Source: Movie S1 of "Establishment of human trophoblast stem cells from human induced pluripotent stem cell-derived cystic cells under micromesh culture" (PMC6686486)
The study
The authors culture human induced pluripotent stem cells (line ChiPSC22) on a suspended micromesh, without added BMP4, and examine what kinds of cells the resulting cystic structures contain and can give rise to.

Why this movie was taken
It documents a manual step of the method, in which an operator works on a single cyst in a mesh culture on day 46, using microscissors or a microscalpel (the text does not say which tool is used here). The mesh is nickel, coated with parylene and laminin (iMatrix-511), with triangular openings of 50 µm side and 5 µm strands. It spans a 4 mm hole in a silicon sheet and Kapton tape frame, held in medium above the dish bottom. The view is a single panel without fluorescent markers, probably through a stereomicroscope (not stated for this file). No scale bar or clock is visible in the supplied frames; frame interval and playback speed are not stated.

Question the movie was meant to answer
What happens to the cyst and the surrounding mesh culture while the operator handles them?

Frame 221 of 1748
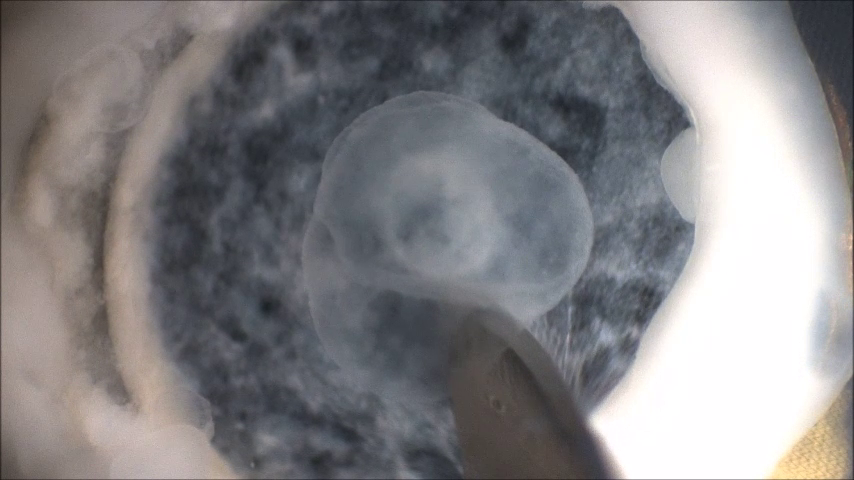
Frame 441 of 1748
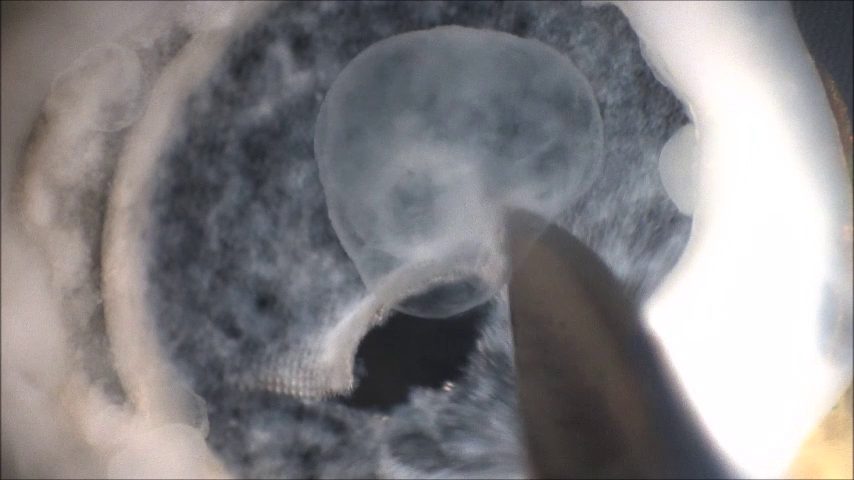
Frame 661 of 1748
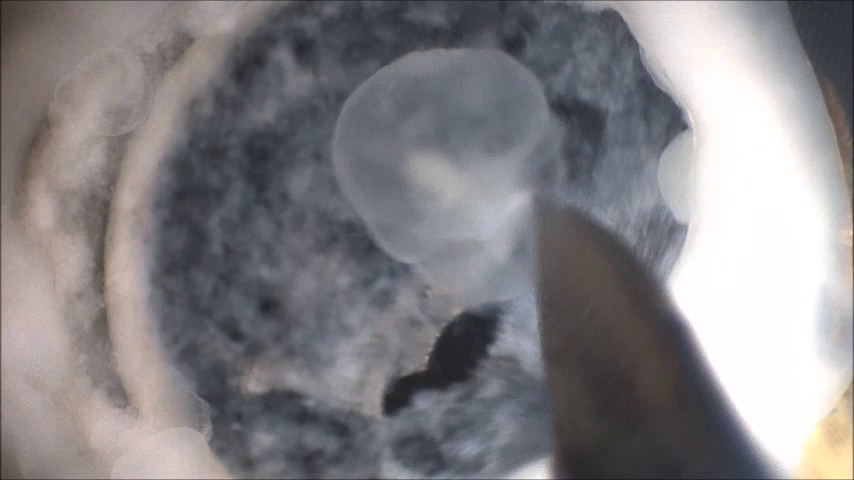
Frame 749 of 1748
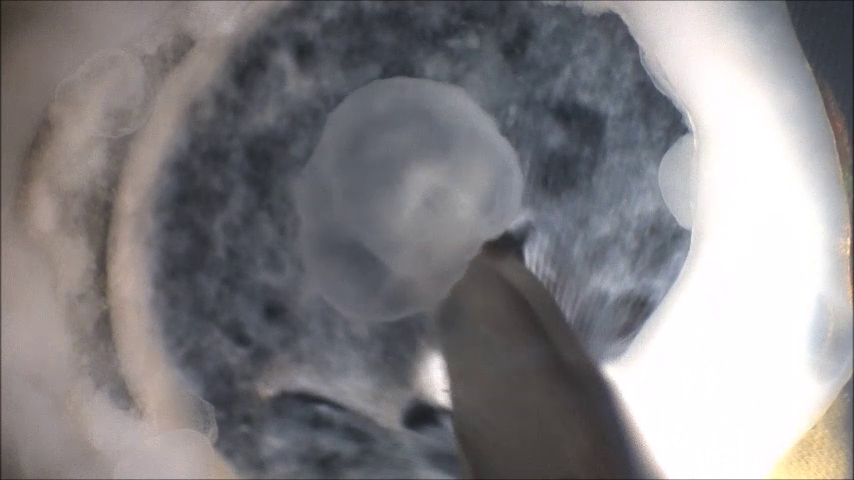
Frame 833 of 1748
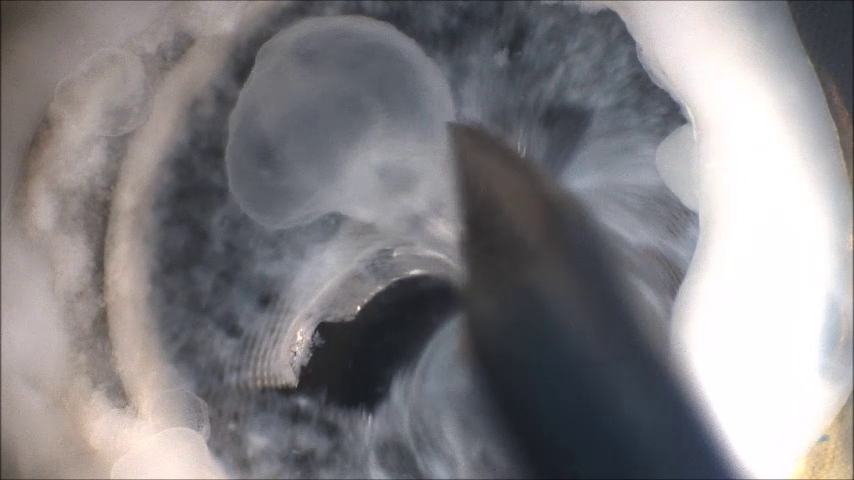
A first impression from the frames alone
Fan-shaped streaks around the tools are probably largely optical, so they are weak evidence for tissue tension. Seen: streaks appear at the lower margin at frame 50, before the blade covers the sheet. They follow the tool everywhere and vanish when it leaves (997, 1381, 1695). Near the blade the edge of the supposedly rigid frame also seems to bend or shift inward (about 889, 1246, 1296), then regains its line. Inference: a meniscus or dimple at the medium surface acts as a moving lens. This weakens the notes' repeated readings of taut, buckled or load-bearing sheet and some of the apparent shifts of the cut edges. Real bending remains where dark gaps open and mesh edges fold.

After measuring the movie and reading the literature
Tool-side streaks come mostly from bent liquid surface
In this one movie, the fan-shaped streaks that seem to show the cell sheet being stretched around the blade are probably mostly a lens effect of the disturbed liquid surface, because the neighbouring frame and the cell-free tape appear to shift and smear at the same times, and the streaks go as soon as the tool leaves the liquid.

The movie shows an operator cutting one cyst from a suspended mesh culture of human iPS-derived cells. Fine lines fan out in the cell sheet beside the blade, tempting one to see a taut sheet. The lines are there, but they are weak evidence for tension.

First, the limits. There is one movie and no control; the liquid surface is not imaged, so the cause is inferred. My direct test of the mechanism was mixed. A radial distortion from one source described the sheet better than uniform stretch in 4 of 6 frames, but predicted the frame edge better than a fixed frame in only 1 of 6 and worse in 4. Flow curl was not small, as a simple surface-slope picture would require.

The case rests on what moves with what. The reader proposed that a frame mark staying still while nearby sheet moves would refute the idea. That occurred in 0 of 243, 0 of 200 and 0 of 52 moving-sheet frames for three patches. Sheet and mark were not equal, differing by medians of 2 to 6 px, so some true strain could be present.

Because the bright rim may carry tissue (Fig. 1C), I also used the cell-free Kapton tape. It shifted more than 5 px against the left frame in 177 of 200 measurable blade frames and 6 of 6 with the pale implement, and in 0 of 12 and 0 of 61 frames without a tool. Frame and tape marks departed from rigid motion in 318 of 325 blade frames. Tape pattern contrast fell from 6.8 to 2.8 and returned; part could be defocus.

One clean withdrawal helps: between frames 1357 and 1360 the streaks and misfit disappear together while the blurred blade is still in view. Another, at 1156-1162, removes the streaks but leaves about 2 px of misfit, and after 1690 a 2 px offset persists in 20 of 20 frames. A surface still settling, or changed after cyst removal, could explain these; that is untested.

The paper draws the mesh under a free medium surface and uses the movie only to show isolation. Image displacement through a sloping liquid surface is known physics, as are medium menisci in culture imaging.

The reader's caution stands at about 0.92, with one correction: streaks remain near frame 1000. Dark gaps, folded mesh and the altered left flap outlast the tool and are real. Sheet positions should be compared only between frames with no tool in the liquid. This is a useful caution, not a biological finding.

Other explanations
1. Sheet tension is the main cause (about 0.04). For: the blade does pull the sheet; sheet and mark differ by 2-6 px; an affine strain fits 2 of 6 frames as well or better. Against: cell-free tape shifts and smears (177 of 200 frames); frame mark never fixed (0 of 243); shifts reverse. A smaller elastic strain under the optical effect remains untested.
2. The frame, dish or rim really moves or flexes (about 0.04 as main cause; small motions likely). For: the bright band could be tissue grown on the rim, as Fig. 1C shows white rim tissue; sheet and marks moving together also fits a moving support. Against: left frame median shift (0,-1) px while tape median is (2,-8), up to 29 px; misfit above 1 px in 318 of 325 frames; tape texture degrades. Degraded texture alone could also be defocus.
3. Motion blur or defocus. Contributes at 1357-1360 and perhaps to tape contrast, but does not displace edges; directed lines persist over frames 37-55.
4. Repeated or spliced frames: no identical kept frames; skipped frames not examined.
Changes outlasting the tool, hence real: dark gaps, folded mesh, left flap (match 0.37 at 1530).

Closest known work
Nearest: PMC13493441 (opened, passages), free-surface synthetic schlieren after Moisy et al. 2009. Same: displacement of a submerged pattern follows the slope of the liquid surface, including a depression. Differs: a planned measurement on a dot pattern, with no tool or tissue.
PMC10082838 (opened, passages): culture medium in wells acts as a liquid lens. Differs: static wall meniscus, phase contrast.
PMC6481735 (opened, passages): mouse ES cells on similar suspended mesh; nothing on this effect in the passages searched.
PMC9777829 (not opened; search abstract): image distortion through a wavy water-air surface.
Left as new: nothing in principle; only that this particular movie carries the artefact.

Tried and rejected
Curl against divergence of optical flow: curl rms 0.050 against divergence 0.049 at frame 40 and 0.078 against 0.118 at 49. A pure surface-slope field should have little curl, so this does not support the model; flow in the textureless frame is unreliable.
Warp fit including the bright frame: dominated by brightness, did not settle dent versus lift. Sheet-only fit predicting the frame edge: better in 1 of 6, tie in 1, worse in 4. Affine control: radial source wins 4 of 6.
Tape line orientation: uninformative (0.27-0.29 at 25, 100 and 400), so I do not claim measured streaks on tape.
Right-sheet line order as an absolute measure: start (0.426) and end (0.334) of the tool-free movie differ.
Edge readings where a tool covers the row, and marks matching at or below 0.93 (sheet patches at or below 0.85), were excluded.

